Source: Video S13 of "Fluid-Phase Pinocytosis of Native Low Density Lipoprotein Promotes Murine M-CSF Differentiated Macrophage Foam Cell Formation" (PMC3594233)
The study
The authors culture macrophages from mouse bone marrow for about a week in the growth factor M-CSF, and use inhibitors and mutant mice to test which cell components matter for uptake of LDL and surrounding fluid. One route they follow by microscopy is macropinocytosis, in which membrane ruffles enclose fluid in large vacuoles called macropinosomes.

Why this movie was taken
It is one of a set comparing drug vehicle with several inhibitors; this one is the microtubule inhibitor nocodazole (10 µM). Wild-type macrophages were pretreated 30 min with the drug without serum or M-CSF, then given fresh serum-free medium with M-CSF (50 ng/ml) and the drug, and filmed during this 30 min treatment. Single panel, time-lapse phase contrast, 20X objective, 37°C; no fluorescent marker, so grey levels reflect optical contrast only. One image every 10 s for 30 min (about 180 images; some are repeated in the file). No clock or scale bar in the frames.

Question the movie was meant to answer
What do the shape, surface activity and vacuoles of macrophages look like over time with nocodazole present?

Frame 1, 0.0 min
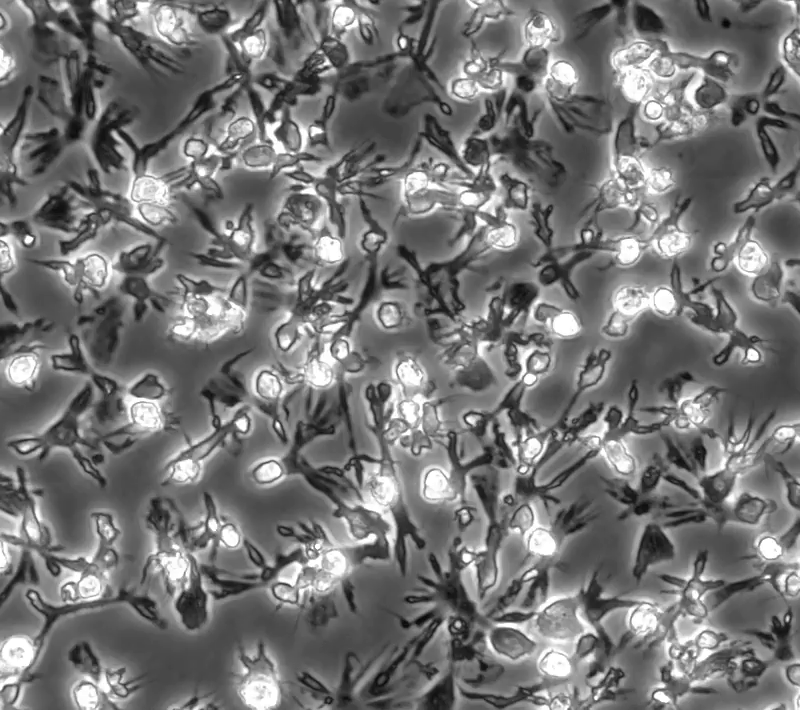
These are mouse macrophages grown from bone marrow, cells that continuously sample surrounding fluid. In macrophages generally, M-CSF binding its receptor activates PI3-kinase and Rac, and actin polymerisation pushes up membrane ruffles; some close into macropinosomes, taking in fluid and any LDL dissolved in it. Microtubules do not push out the ruffles, but they support elongated shape, carry vesicles inward and restrain Rho-driven contraction, partly by holding the Rho activator GEF-H1. In dendritic cells, nocodazole raises RhoA activity and myosin phosphorylation (PMC7265309). Nocodazole prevents tubulin assembly, so the movie asks whether shape, ruffling and vacuole formation persist without a normal microtubule network.

The cells have already had 30 minutes of drug without growth factor, and most look retracted. Some have pulled into thick, rounded bodies that appear phase-bright, while others remain flat and phase-dark, anchored by narrow, branched arms that radiate from a small centre, some with widened tips. Such arms are probably what is left when the cell margin withdraws between adhesions, as expected if contractility has risen. Starvation alone is a weak explanation: macrophages starved the same way but given only vehicle open their films as mostly broad, flat or elongated cells with bright, round vacuoles, and those filmed without M-CSF are mainly spindles rather than stars. Crowding or variation between cultures could still contribute, and there is no pre-drug image here. Few broad, fan-like margins are evident, and I cannot identify a definite set of large, clear macropinosomes. Whether the margins are ruffling needs later frames.

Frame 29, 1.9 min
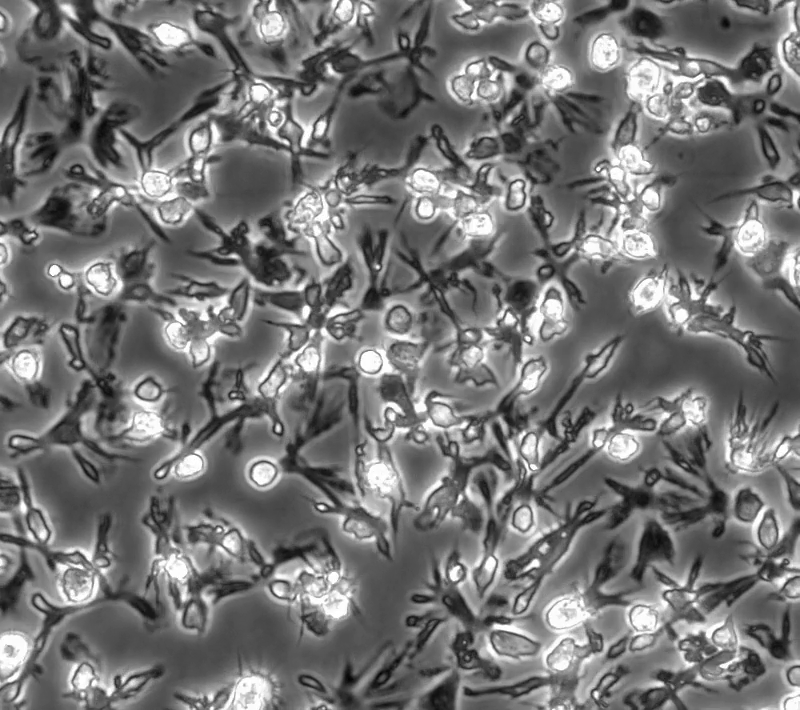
The macrophages are still remodelling their surfaces vigorously, so their actin and myosin remain active despite nocodazole. Changes are local and opposed: one long arm keeps its shaft while its looped, widened tip narrows to a point within about a minute. Nearby, a rounded cell with a side lobe draws in, thickens into a bright ring around a darker centre, then elongates and puts out short projections. That centre may be thinner cytoplasm or phase optics, so I would not call it a macropinosome.

The star-shaped cells hold most of their arms in place while rounded bodies shift and change lobes between them, which suggests that adhesions persist as the cortex pulls and relaxes. The arms are therefore not just passive retraction remnants, as I implied earlier, because their tips still remodel. The lobes could be ruffles or contraction-driven blebs; at this magnification I cannot separate them. No general spreading or wave of clear vacuoles has followed M-CSF yet.

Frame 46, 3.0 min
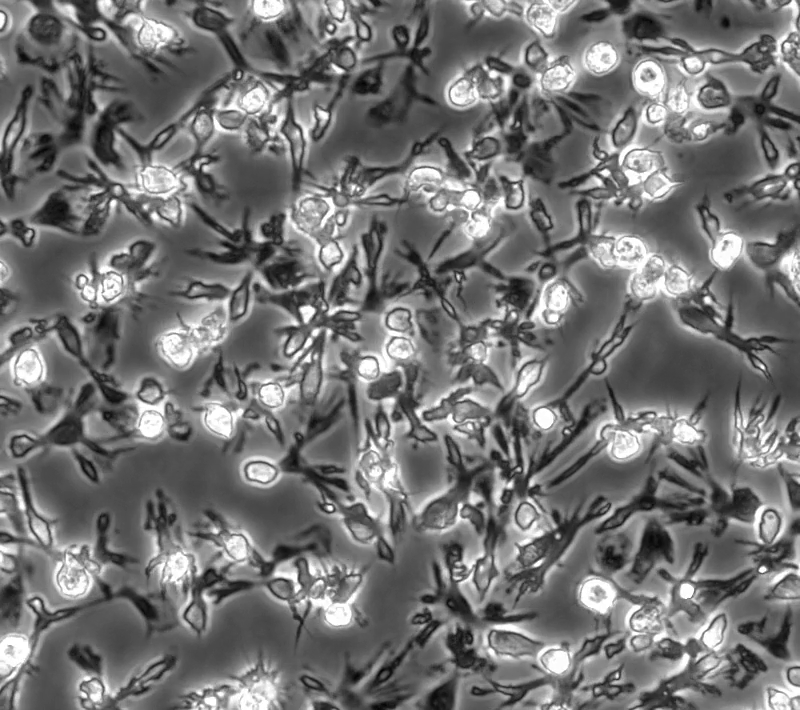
The macrophages are still extending and withdrawing whole processes, so nocodazole has not frozen their motility. One long arm pushes its forked tip across open substrate by more than a rounded cell's width, until it nearly meets a neighbouring cluster, while a small lobe swells on its shaft. Actin assembly probably drives this growth, though residual microtubules cannot be excluded. Elsewhere another long arm disappears as a rounded cell beside it shifts in the direction of withdrawal, consistent with adhesion release and actomyosin contraction.

Rounded cells gather beside that growing arm into a short chain, but only by shifting and reshaping, and nothing shows they are attracted to one another. A lobed cell crumples into a rough, bright mass and smooths again within a minute, more like contraction or blebbing than sustained ruffling. My earlier emphasis on fixed arms was therefore too strong: many star-shaped cells hold theirs, but some arms turn over. Round, darker centres persist in a few cells, but no definite macropinosomes form.

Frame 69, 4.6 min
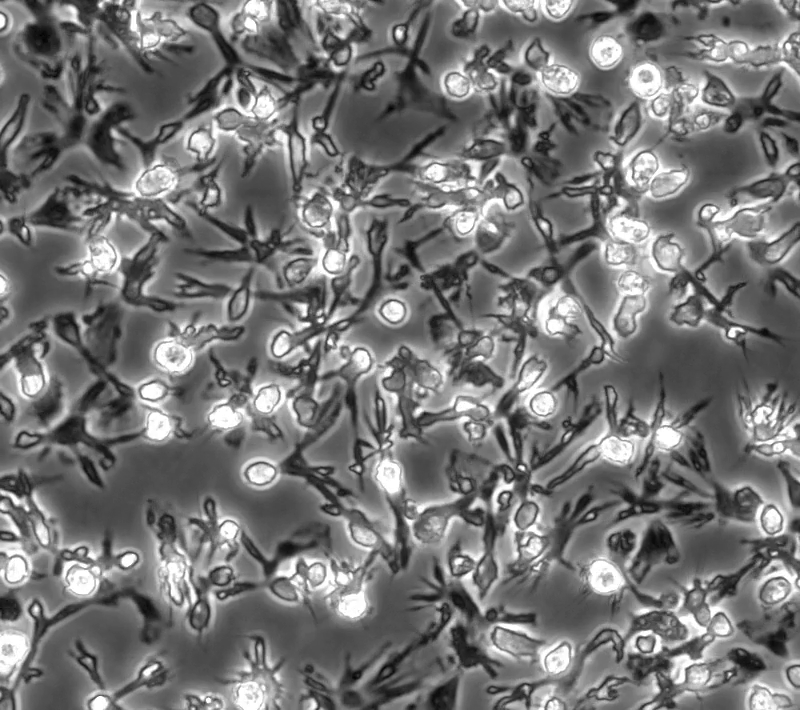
The macrophages convert between thick, rounded and thin, spread shapes within about a minute, so their actin cortex and adhesions still reorganise quickly with nocodazole present. The long arm that had reached the rounded cluster does not last: its far half swells into a row of beads, which become a flatter, lobed body, while the near half remains as a thinner stump. Pearling of a tube under tension, with little microtubule support, could explain the beading. Cytoplasm moving along the arm, or a neighbouring cell overlapping it, is also possible.

The cluster loosens as a thin, rough-edged body emerges beside it, which supports my view that the gathering was not stable attraction. Nearby, a rounded cell flattens, probably as contraction eases and adhesion spreads. Another long, fork-tipped arm crosses the former arm's path by the end. One rounded cell enlarges around curved lobes that could be a folding ruffle, blebs or vacuoles; I cannot follow any macropinosome closing.

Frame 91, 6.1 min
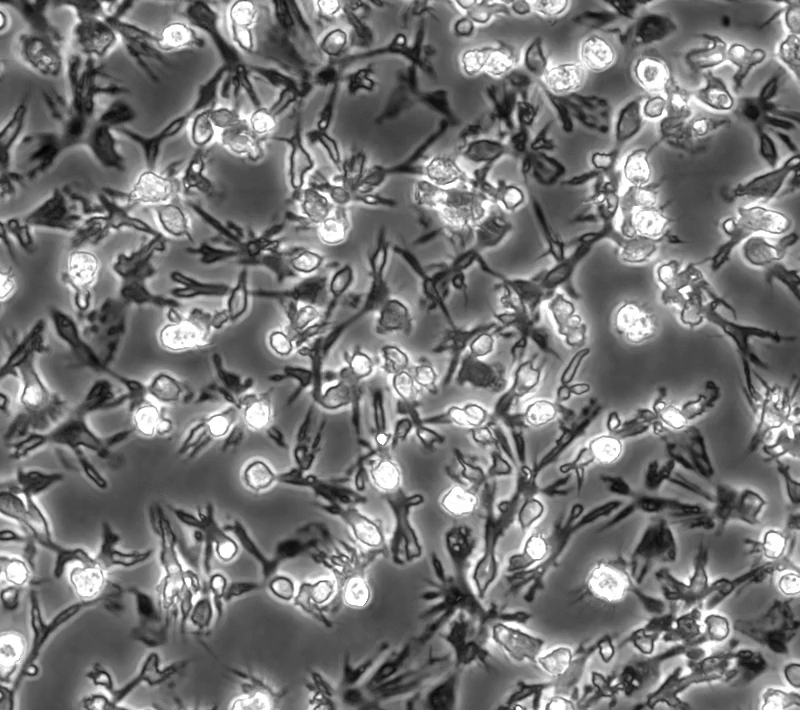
The macrophages keep switching between a thick, contracted state and a flat, adherent one, and neighbours go opposite ways, so each cell seems to set its own balance of cortical tension and adhesion. One round, bright cell flattens into a dark, polygonal body within about half a minute and stays flat, while a grey, spread body below it draws up over about a minute into a compact, bright mass. The lowest cell of the rounded chain pulls in its trailing lobe and ends alone on open substrate, which points to contraction. Stronger Rho-driven contractility under nocodazole would fit, but ordinary detachment could look the same.

The fork-tipped arm swings downward, loses its upper connection and shortens into a small forked piece. It may be a slender separate cell rather than the arm I described, or a process now held from below. The cell with curved lobes flattens and lengthens, but its lobes stay at the margin, favouring folds or blebs over enclosed macropinosomes.

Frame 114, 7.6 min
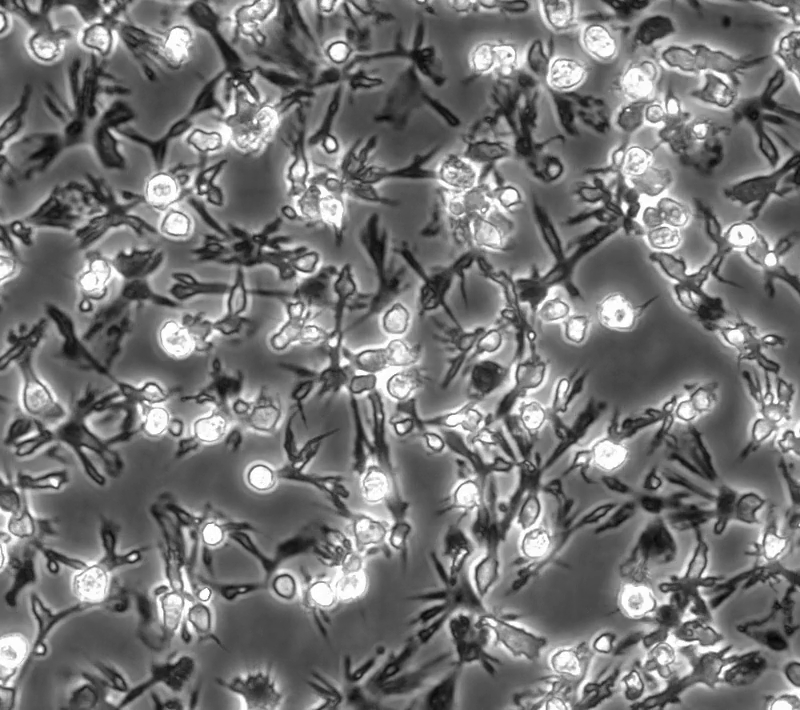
The macrophages are redistributing cell material along existing attachments, so nocodazole has left both protrusion and contraction working. Beside the open gap, a crumpled, lobed body stretches along the branched arms below it within about a minute. It forms a strand with a dark, flat middle and a thick, bright lump that moves toward the fork. Contractile flow could carry that material, though a second cell sliding over the arms would look similar.

The isolated rounded cell changes outline, then sends out one fine, straight spike, which lasts to the end without the body spreading. An actin-rich filopodium is likely, but a retraction fibre is possible. At the lower margin of the field, another rounded cell flattens into a dark body fringed with short spikes, so it can still spread. The small forked piece shortens to a blunt rod, continuing its earlier withdrawal.

Round, darker-centred profiles persist in a lobed body of the former chain, but blebs or overlapping cells explain them as well as macropinosomes; I see none close.

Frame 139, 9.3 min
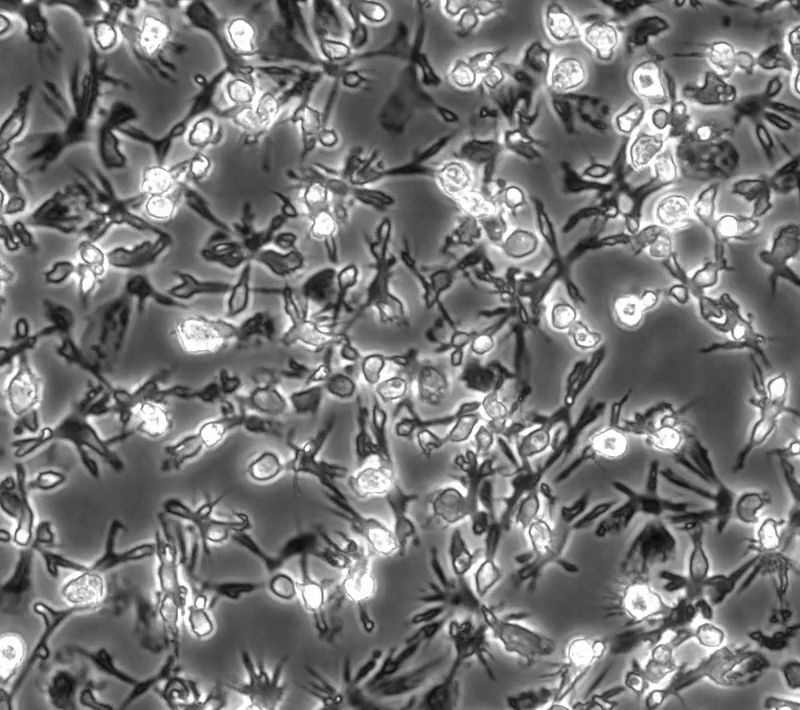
The macrophages are still pushing cytoplasm into new projections, so nocodazole has not stopped local protrusion. The isolated rounded cell's fine spike thickens at its base as a bright, tapering lobe moves along it. The spike then disappears, leaving a short, beaded side lobe. The cortex probably squeezed cytoplasm into a weak spot or existing protrusion. That weakens my suggestion of a retraction fibre, though actin-driven growth remains possible.

At the lower margin, the spiked cell lengthens its short fringe into separate fingers whose tips reach beyond the earlier edge. Some radial arms therefore grow outward, rather than only being left behind as the margin between them retracts.

The lobed body of the former chain smooths over about a minute into one larger, rounded, granular profile. Its separate lobes were therefore probably surface folds, blebs or overlapping cells, not stable macropinosomes. A smooth, grey body also emerges below the upper cluster, but its size suits a cell or large lobe better than a vacuole.

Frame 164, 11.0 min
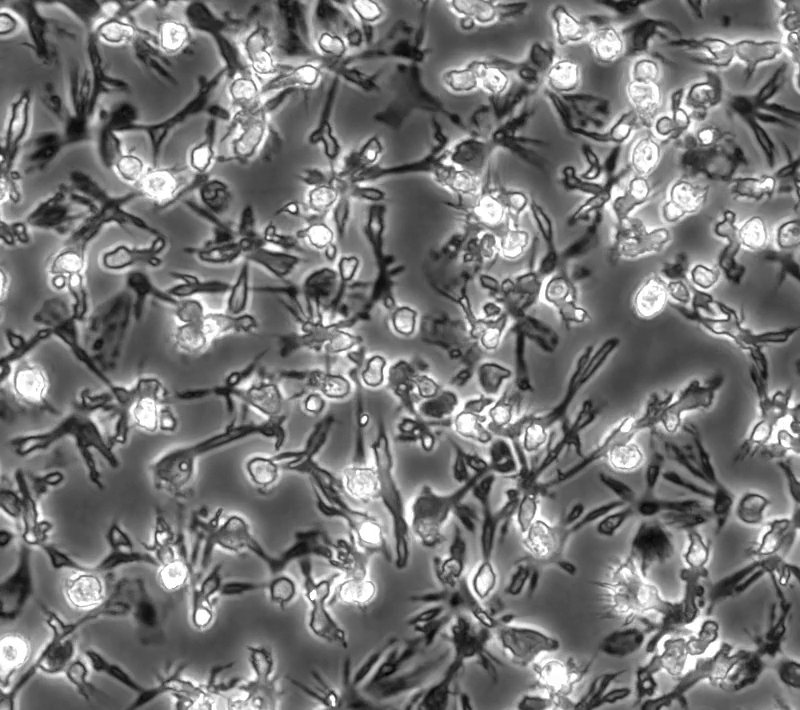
The macrophages can still build broad protrusions, not only narrow arms. At the lower edge of the open gap, the crumpled body sends out a rough process within about half a minute. Its thin end widens into a grey lobe, then becomes darker and ragged-edged while staying extended, as a flattening, adhering margin would. Actin assembly probably drives it, making this a better candidate for a lamellipodium or ruffle than the earlier transient lobes, though contraction could also squeeze cytoplasm forward.

The isolated rounded cell swells into a smooth oval and loses its beaded side lobe. Withdrawal into the body is likely, but the lobe ends near a neighbouring strand and could have joined it. Near the lower margin, the bright spiky cell flattens while keeping a radial fringe.

One rounded cell beside the gap shows a ring around a darker centre for about a minute. It could be a vacuole or the nucleus; I cannot see it arise from a closing ruffle.

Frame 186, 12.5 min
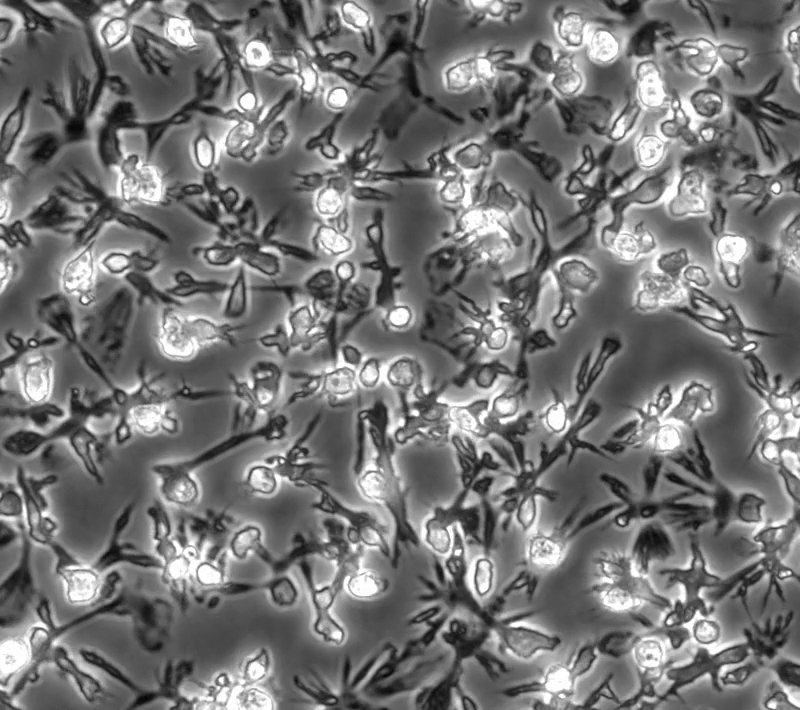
The macrophages complete short cycles of spreading and withdrawal, and contraction prevails in several of them. Beside the gap, the ringed cell, or one overlapping it, opens a thin, dark sheet within about 15 seconds. By the end that sheet has drawn up into a grey, granular body with a spiky edge. Actin can thus still spread a margin without a normal microtubule network, but this one does not hold. Small, round spots in the sheet are brief and could be vacuoles or folds; I see none enclosed from a ruffle.

At the gap's lower edge, the trailing arm disappears within about 15 seconds, fast enough to suggest sudden adhesion release under tension. The leading process also shortens into a thick lobe, so my lamellipodium candidate was at best short-lived. Across the gap, a forked arm retracts as a bright bead, leaving a fine thread that is probably a retraction fibre. The formerly smooth, isolated oval crumples into a rough, broader mass against the neighbouring strand, consistent with blebbing or folding of its cortex.

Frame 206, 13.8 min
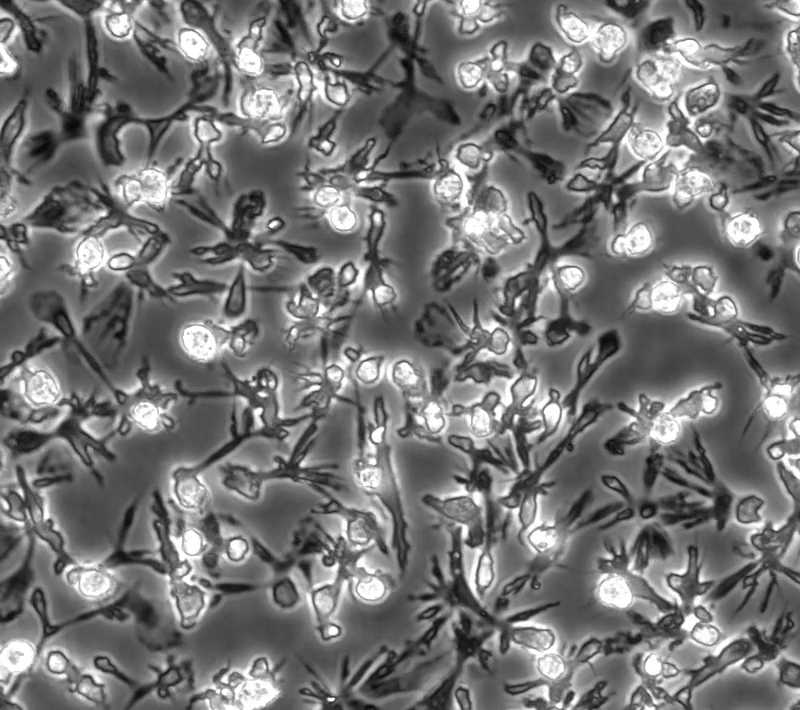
The macrophages are partitioning cytoplasm between rounded bodies and thin arms, and the changes again run in opposite directions in neighbouring cells. A small cluster of short processes opens within about half a minute into a star with long, straight arms, while the rounded body attached to it flattens and turns grey. Actin assembly along adhesions probably extends these arms, with cytoplasm spreading out of the body, so a star shape under nocodazole can be built as well as left by retraction.

Nearby, a cell with a ragged side extension contracts over about half a minute into a compact, bright sphere, leaving that extension as a forked remnant that later shortens. On an elongated strand, a bright bead forms and thickens as the arm above it thins, consistent with contraction or pearling. A bright sphere on another arm turns grey and spiky within about 15 seconds, probably by rapid re-adhesion. Small bright spots in one branching body could be vacuoles or folds; I see no ruffle close around fluid.

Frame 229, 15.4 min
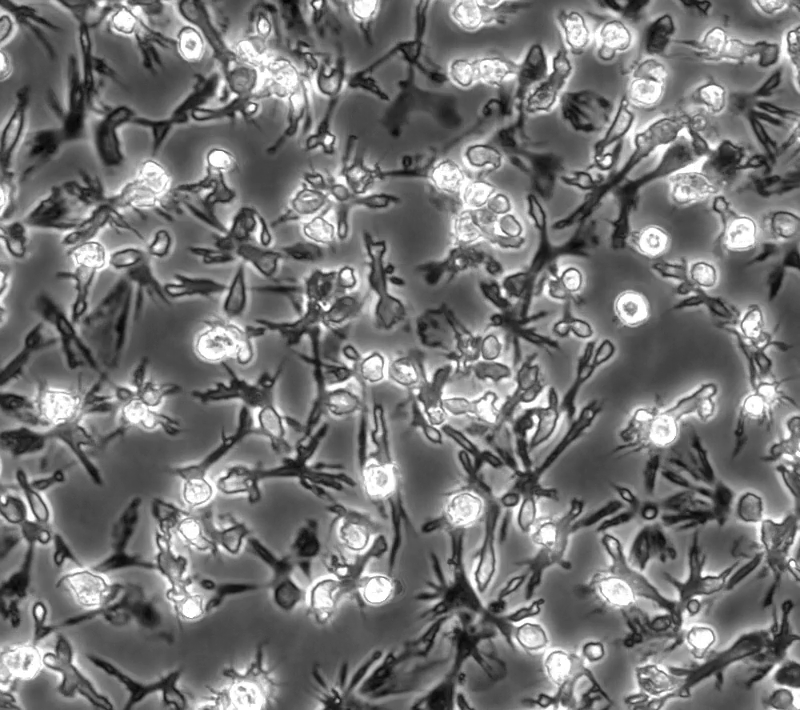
Contraction wins in two neighbouring macrophages beside the gap, which give up most of their visible attachments and round up. The lower one first parts from its small cluster and draws in its ragged side projections within about a minute, ending as an isolated sphere. The upper one briefly becomes ragged and puts out fine spikes, then compacts over the last half minute. Strong cortical actomyosin tension with weakened adhesion would explain both; nocodazole's release of GEF-H1 could contribute, but cell death cannot be excluded unless they respread.

Each develops a darker centre only as it becomes nearly spherical, so the similar ring I noted at 11.0 min more likely reflects rounding and phase optics than a vacuole. Just above, a rounded cell instead flattens into a granular strand along the branched arms within about 15 seconds, so tension is not rising uniformly. In a nearby cluster, a grey lobe shrinks and several round profiles appear and persist, probably blebs or overlapping cells; macropinosomes are possible, but I see no ruffle closing.

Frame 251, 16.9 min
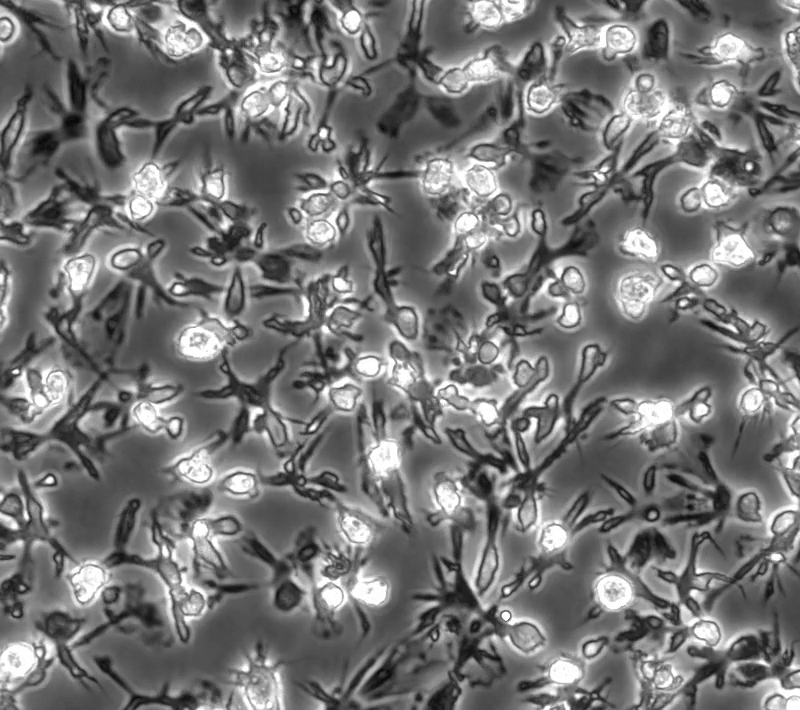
The two macrophages that rounded up beside the gap become irregular again, so the sphere is a passing state of their cortex. The lower one roughens within about half a minute, then enlarges into a grey, granular, lobed body, while the upper one turns angular. Both lose their darker centres with the spherical shape, supporting phase optics over a vacuole. Relaxing cortical tension with blebbing or early re-adhesion would explain this; as neither clearly flattens, I still cannot exclude injury.

Above them, the granular strand I described as flattening draws up into rounded bodies over about a minute and leaves thin arms behind, so that spreading did not hold. Near the centre of the field, a star-shaped cell's fan of fingers shortens, while a bright cell on a nearby strand extends a ragged, multi-fingered foot. Nocodazole therefore still permits protrusion beside retraction. A small, bright, round spot appears in one dark, flat body and persists, a possible vacuole, but I see no ruffle forming it.

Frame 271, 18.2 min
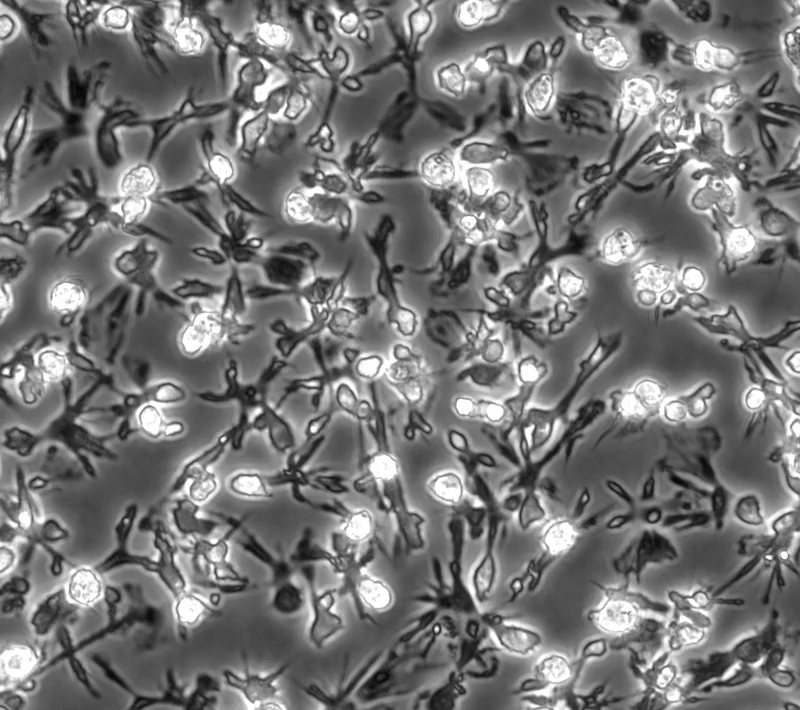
The macrophages keep cycling between contraction and spreading, and the cells beside the gap stay active, which makes irreversible injury less likely. The lower one stretches toward neighbouring small round bodies over about half a minute, then gathers into a lobed mass touching them. A lobe pulled in by cortical contraction would explain this, though overlap with those cells confuses the outline. The upper one rounds again, regains a dark centre, then turns granular with fine spikes, so its ring again comes and goes with rounding.

Further down, a compact, ringed sphere broadens within about half a minute and puts out a spiky fringe, an attempt to re-spread. A long arm nearby loses its club-shaped tip and ends in fine points, as thick cytoplasm flattens or drains back along it. A lobed strand instead resolves into two joined bright spheres, consistent with pearling under tension. The bright spot in the dark, flat body lasts most of the interval, but I see no ruffle closing to form a macropinosome.

